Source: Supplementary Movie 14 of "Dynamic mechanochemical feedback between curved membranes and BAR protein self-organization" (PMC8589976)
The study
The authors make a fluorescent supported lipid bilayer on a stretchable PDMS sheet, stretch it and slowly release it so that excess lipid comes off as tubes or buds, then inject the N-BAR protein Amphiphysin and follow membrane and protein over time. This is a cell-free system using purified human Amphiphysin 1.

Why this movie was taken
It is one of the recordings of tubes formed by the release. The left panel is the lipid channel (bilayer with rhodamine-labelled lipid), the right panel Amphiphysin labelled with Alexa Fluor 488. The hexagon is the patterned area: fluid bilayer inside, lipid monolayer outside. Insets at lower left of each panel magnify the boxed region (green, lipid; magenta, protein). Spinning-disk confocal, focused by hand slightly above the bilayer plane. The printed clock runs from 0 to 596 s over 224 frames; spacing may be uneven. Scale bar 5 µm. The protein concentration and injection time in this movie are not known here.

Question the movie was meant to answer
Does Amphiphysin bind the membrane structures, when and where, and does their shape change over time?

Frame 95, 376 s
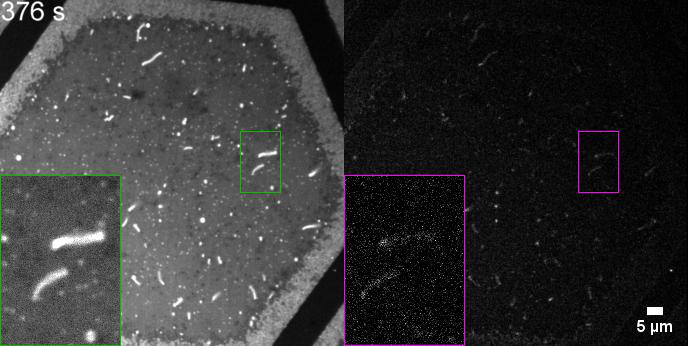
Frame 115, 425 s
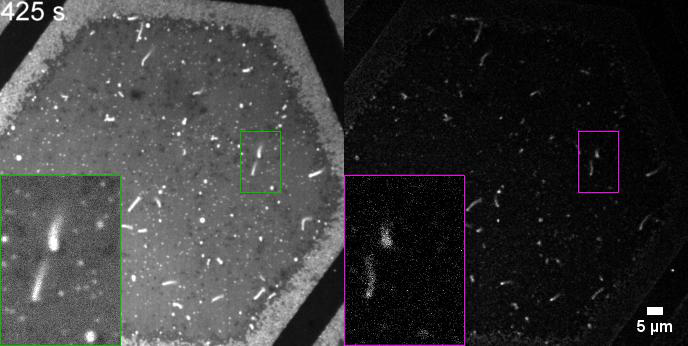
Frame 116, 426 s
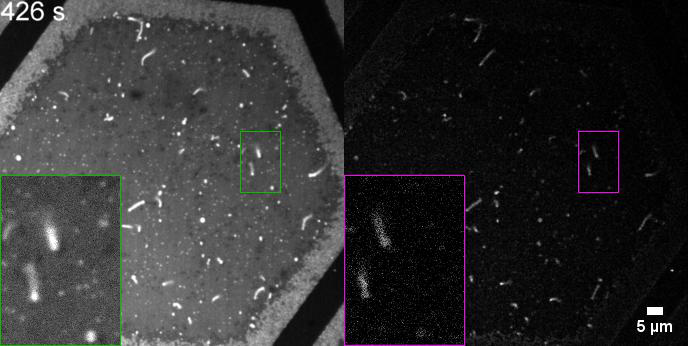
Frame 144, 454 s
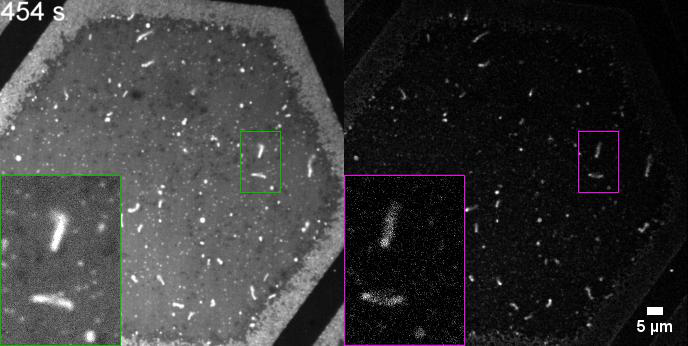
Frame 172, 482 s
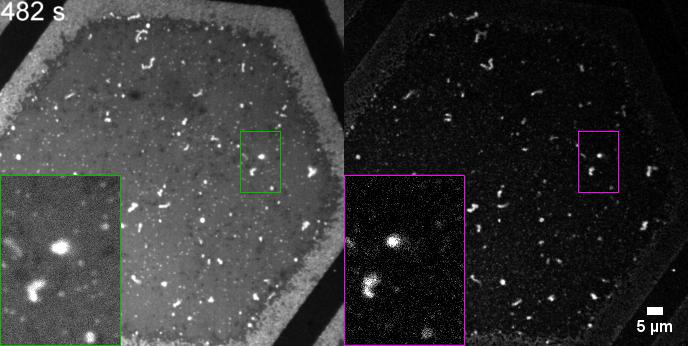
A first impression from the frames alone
A smooth coated tube passes through a dumbbell stage, with a bulb at each end and a neck above the base bulb, before it compacts. Seen: at 438 and 444 s the upper tube has a round swelling at its base and another at its free tip. At 444 s a narrower waist separates the base bulb from the shaft. The neighbouring bud is visible as a separate spot beside the tip in both frames, so it cannot be the whole tip bulb. At 457 s the tip is again wide. Amphiphysin covers base, shaft and tip. Until about 402 s the same tube was a smooth rod of even width. Inference: the shape change may start at the ends, with quasi-spherical lobes coexisting with a cylinder while coverage is still low. Established: theory and other work allow sparse BAR proteins to coexist with different curvatures, and a closed end cap and a neck are natural places for a shape instability to start. Upright or folded end segments remain the main alternative.

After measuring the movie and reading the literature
Tube swells at both ends as beading starts
After a curvature-sensing protein coats it, one smooth membrane tube swells into a ball at each end with narrowings behind them, which is an early form of the beading that the paper already reports, pictures and simulates.

What could not be tested comes first. There is no z-stack, so end lobes cannot be proved round; local coverage was not measured because the lipid display is clipped; and a strict ends-first order came out mixed.

The shape change itself is real in one tube. The upper tube in the magnified inset is an even rod until about frame 106 and then often tilts out of focus. From frame 126 it has a round base lobe, a wide tip and narrowings behind both. Both ends exceed the middle by 15% in 9 of 14 frames in 125-138, against 0 of 16 in 90-106; the base-to-neck ratio rises from 1.09 to 1.75. A second segmentation also gives 9 of 14, against 1 of 56 in frames 1-87. Amphiphysin covers the whole object. The tube is not a pure dumbbell: 13 of 14 frames have a base-side neck and 10 of 14 a tip-side neck, but 9 of 14 also have a pinch in the middle third.

Repeats are partial. The lower tube of the same inset does not show the stage (1 of 11). In Movie 15 one inset of two does, 5 of 48 rising to 7 of 10. In Movie 16 the pooled share rises from 12-28% to 46%, with inner beads present, and falls back to 21%. The no-protein inset of Movie 3 gives 0 of 22, from a short tube. These counts are repeated frames, not independent tubes.

The best explanation is the paper's own: Amphiphysin makes tubes pearl, at low and nearly uniform coverage. Its simulation shows end lobes growing and end necks closing while the centre is still nearly even, simulated tubes of three lengths do likewise, and its experimental tube in Fig. 3b has wide ends at 390-405 s. An upright end segment would not make a neck narrower than the shaft, so I rate that rival at about 10%. The later wide tip at 457 s is less safe, since kinks appear from frame 141 and the paper says the reshaped tubes in this movie collapse on themselves.

Whether the ends truly lead is open. The base neck is the only constriction in frames 124-125, and in 5 of 7 frames with all three the middle pinch is the shallowest, but it is present from frame 126. A geometric cause is inference; the model tube starts with slightly swollen ends. What remains beyond the source, the only paper opened, is a width measurement of one tube. Searches gave only general work, read as abstracts.

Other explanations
(1) Upright or folded end segments of constant radius (about 10%). The decisive test, a z-stack, cannot be run; a reviewer raised the same concern. For: one plane only; kinks appear from about frame 141, so the wide tip at 457 s may be a fold. Against: an upright segment does not make a neck narrower than the shaft, and tilted frames before 122 show a bright base and blurred shaft without a neck. (2) Neighbouring bud overlapping the tip (under 3% for the whole pattern): it is a separate spot in several frames and cannot make a base lobe. (3) Protein-free relaxation to a bud (about 2%): Fig. 1d and the text show shortening to spheres; the Movie 3 inset has 0/22 dumbbells, but its tube is short and thick. (4) Saturation or focus (under 5%): the same level measure gives 0/16 at 90-106, where cores are also saturated.

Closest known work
Nearest and only paper opened: PMC8589976 (source). Same: tube, protein, pearling, end lobes in simulated and experimental panels. Left as new: only a frame-by-frame width measure of one tube and the unproved wording that the ends lead. Abstracts only, not opened: PMC7956631 (isotropic curved domains give necklace-like protrusions), PMC6787258 (Pacsin1, pearling vesicles among its shapes), PMC4956757 (I-BAR-coated nanotube diameter and stiffness), PMC4634128 (IRSp53 phase separation along tubules; opening only).

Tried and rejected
A strict ends-first order: middle-third constrictions in 9/14 frames weaken it. Repeat in the lower tube: not found. Repeat in Movie 15 upper inset: no distinct stage. Whole-field census at 0.31 µm/px: the script returned no output, so only insets and Movie 16 were counted, with repeated frames of the same tubes and thus not independent events. Protein-to-lipid ratio along the contour: not computed because lipid is clipped and the two channels show the moving tube in different positions. No z-stack or finer imaging exists in these files.

